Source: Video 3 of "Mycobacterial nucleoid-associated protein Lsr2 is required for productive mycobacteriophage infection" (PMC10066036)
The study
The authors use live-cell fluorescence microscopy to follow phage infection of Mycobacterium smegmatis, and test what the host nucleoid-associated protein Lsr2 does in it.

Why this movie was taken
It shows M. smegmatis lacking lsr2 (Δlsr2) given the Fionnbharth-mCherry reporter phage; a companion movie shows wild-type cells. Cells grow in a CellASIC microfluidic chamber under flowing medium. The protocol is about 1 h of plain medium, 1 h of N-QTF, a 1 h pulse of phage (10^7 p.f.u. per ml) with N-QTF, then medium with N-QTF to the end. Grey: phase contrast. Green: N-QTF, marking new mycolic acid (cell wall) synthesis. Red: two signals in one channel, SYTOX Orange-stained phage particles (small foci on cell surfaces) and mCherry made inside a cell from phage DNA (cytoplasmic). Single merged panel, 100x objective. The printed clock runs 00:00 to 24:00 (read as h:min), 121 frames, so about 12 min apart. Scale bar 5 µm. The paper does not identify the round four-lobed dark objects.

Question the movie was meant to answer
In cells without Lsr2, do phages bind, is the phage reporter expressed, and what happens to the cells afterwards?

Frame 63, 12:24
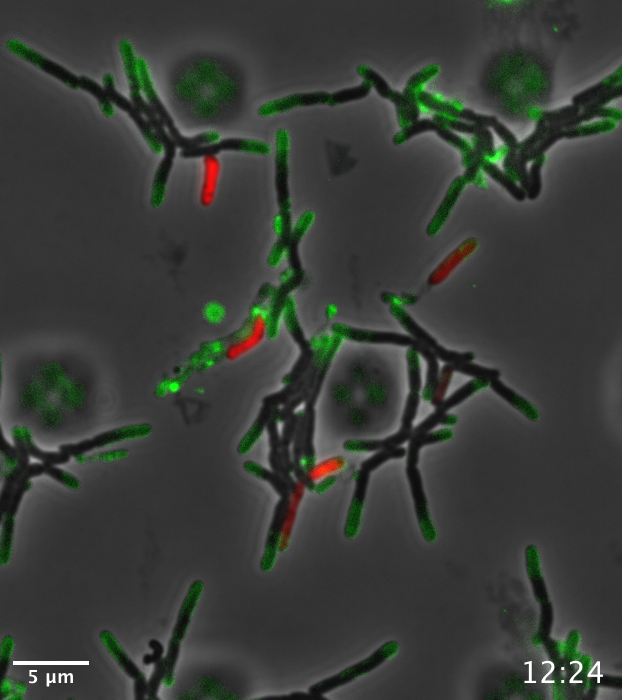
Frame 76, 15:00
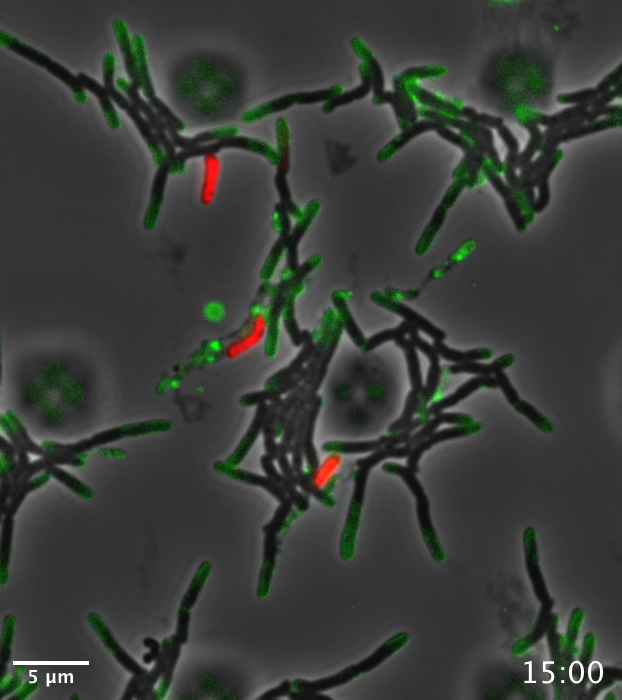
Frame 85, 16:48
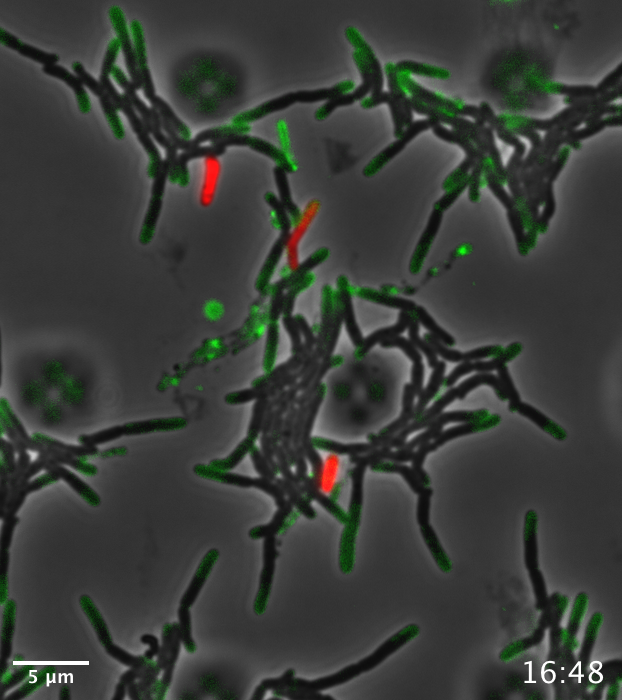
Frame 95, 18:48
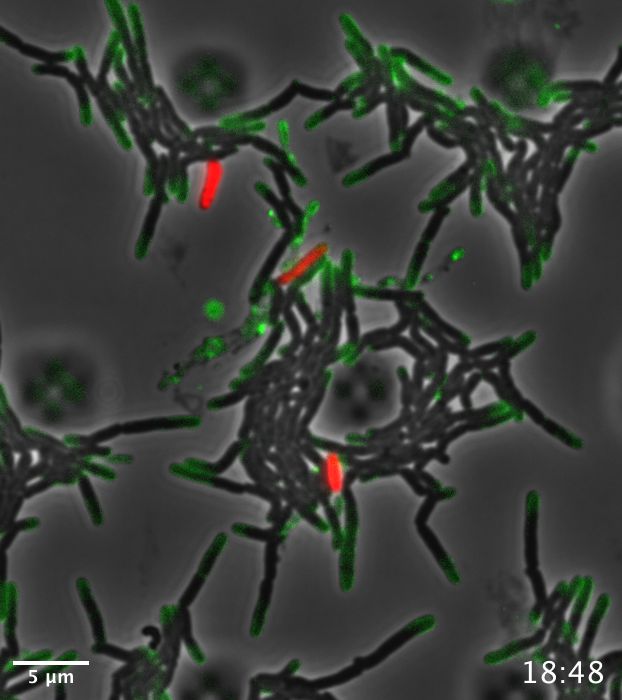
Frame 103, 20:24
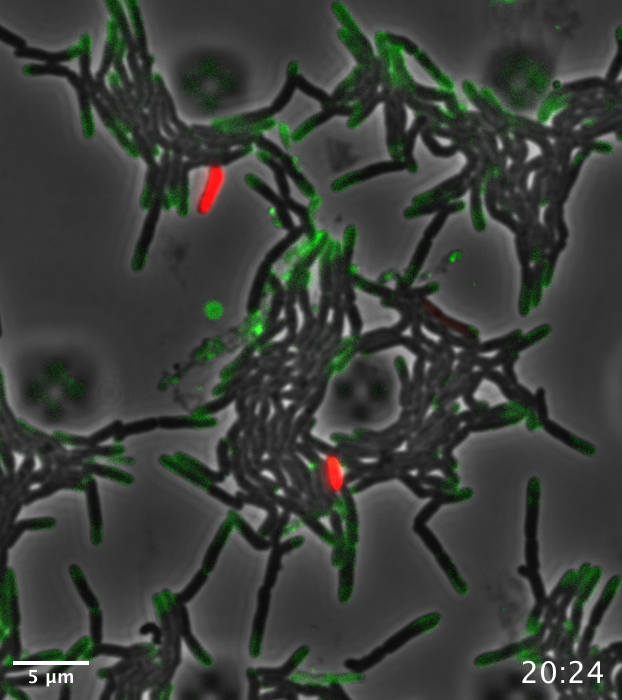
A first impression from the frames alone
Reporter onset moves down one chain cell by cell, suggesting limited secondary infection without Lsr2. Seen: three previously mCherry-negative cells of one chain turn positive in order, at about 14:36, 15:12 and by 17:24. They lose mCherry by 16:36, 17:36 and 19:00. Inference: successive local onsets more than ten hours after the pulse fit phage released inside the field better than slow expression from the pulse. The second onset precedes the first rupture, so this is not a simple A-to-B-to-C chain; one earlier lysate could have seeded the first two, and a later rupture the third. From memory, to be verified, the study reports that cells lacking Lsr2 lyse but do not sustain consecutive bursts that spread infection. A short relay that then stops would test how absolute that is. Released phage were not seen.

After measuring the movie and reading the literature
Late phage flare-ups in bacteria lacking Lsr2
Three related bacteria without the Lsr2 protein switched on a phage reporter and burst more than twelve hours after a one-hour phage dose; this fits the small later outbreaks the paper already describes, but the source of the phage is untested and the cells did not pass it down the chain to one another.

What decides between reinfection and delayed expression, neutralising free phage after the pulse, was not done, and released phage cannot be seen. The tests that could be run here did not support a local source.

The events themselves are real. Three of three named cells in one growing chain go from a flat zero to reporter-positive at 14:36, 15:12 and 17:12, rise smoothly, and vanish in a single frame at 16:36, 17:36 and 19:00, leaving green ghosts. But a cell lying between the first two and a sibling arm stay dark, so infection did not move cell by cell.

Nor did they infect one another. The bent cell was red before the top one burst, and the base rod was red before the bent one burst. Only the top cell's burst precedes the base rod's onset, by 0.4-0.8 h; the fastest region with a reporter-like rise in this field needed 0.8-1.2 h under a heavy phage dose.

Did another visible burst seed them? The chain had lain against burst cells for 5.6-8.6 h without lighting up. Across all seven late onsets in the field, the nearest earlier lysis is no closer than chance in any of seven lag windows. Clustering in space and time appears in only 6 of 25 settings. The quiet period before the late onsets is no evidence either: with so few cells then, zero onsets had probability 0.43.

Reinfection remains the likelier reading, mostly from other data. In Video S6, from a few seeder cells, red objects lacking Lsr2 multiply to 88 in expanding clusters and vanish by about 21 h. Cells lacking Lsr2 release plaque-forming phage, and flowing medium could bring particles from outside the view. Against it, wild-type survivors also show four late onsets, hours after the last tracked loss, which suits delayed expression as well. So I put reinfection at about 60% and leftover phage DNA or particles at about a third.

The paper already states the main point: cells lacking Lsr2 show "only initial minor outbreaks", and later rounds are "strongly reduced" (Extended Data Fig. 6). Fig. 3c uses this very field but skips these hours, and Fig. 4 marks no late onset. What is left is one timed example in three cells, which fits the published view and does not challenge it.

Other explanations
A. Delayed expression of DNA, or late injection by particles, left from the pulse: about 33%. For: founder lay among foci; no dependence on nearby lysis; late rate compatible with a constant low hazard; late onsets in S2. Against: over 12 h of growth without detectable red in this chain; S6 shows cells lacking Lsr2 can sustain local spread. Whether this reporter lacks the repressor was not confirmed.

B. Relay within the chain: under 3%. Bent to base is excluded: the base is red at f87, the bent cell bursts at f89. Top to bent is excluded: the bent cell is red at f77, the top bursts at f84. Top to base leaves 0.4-0.8 h allowing for frame spacing. The fastest region with a reporter-like rise, under many phages, takes 0.8-1.2 h (first foci f9, rise from f14). Correction: a bundle cell red at f13, which I earlier used as the fastest, jumps to about 33 and decays to about 7 by f20, unlike a reporter and perhaps SYTOX entry, so it was dropped.

C. Visible lysate seeded them: about 15%, counted within the best explanation. Losses 1.8-3.6 h earlier exist, 9-24 um away; the f75/f76 losses precede the base onset by 2.2-2.4 h. Lags fit, distances do not help.

D. Display or imaging artefact: under 3%. Neighbours stay at 0 and losses leave ghosts.

E. Uptake of mCherry or debris: under 2%.

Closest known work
PMC10066036 (opened), nearest: same phage, strain and even this field; limited, fading secondary outbreaks without Lsr2 at population scale. What is left as new is only the exact timing in one lineage of 3 cells, including the skipped neighbours.

PMC8509860 (opened): E. coli and T4 in single-cell microfluidics; some bacteria divide under phage and only part of their progeny lyses. Differs in organism, longer phage exposure and receptor-based cause.

PMC13484751 (opened, abstract-length text): phage D29 in M. smegmatis, "heterogeneous and asynchronous" infection; no delayed second wave described.

PMC10703435 seen in search lists only, not opened. Searches in checks showed nothing closer.

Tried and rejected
Relay within the chain: rejected on timing. Two-wave argument from the gap: withdrawn, P=0.43. Clustering: not robust, 6 of 25 settings. Closeness to lysis: negative in 7 of 7 windows. Using the f13 cell as fastest expresser: withdrawn, its signal jumps and decays. Specific to cells lacking Lsr2: rejected, S2 has 4 late onsets. S6 counts after about f133 on the right set aside because of a glow. S4 and S9 lack the reporter.

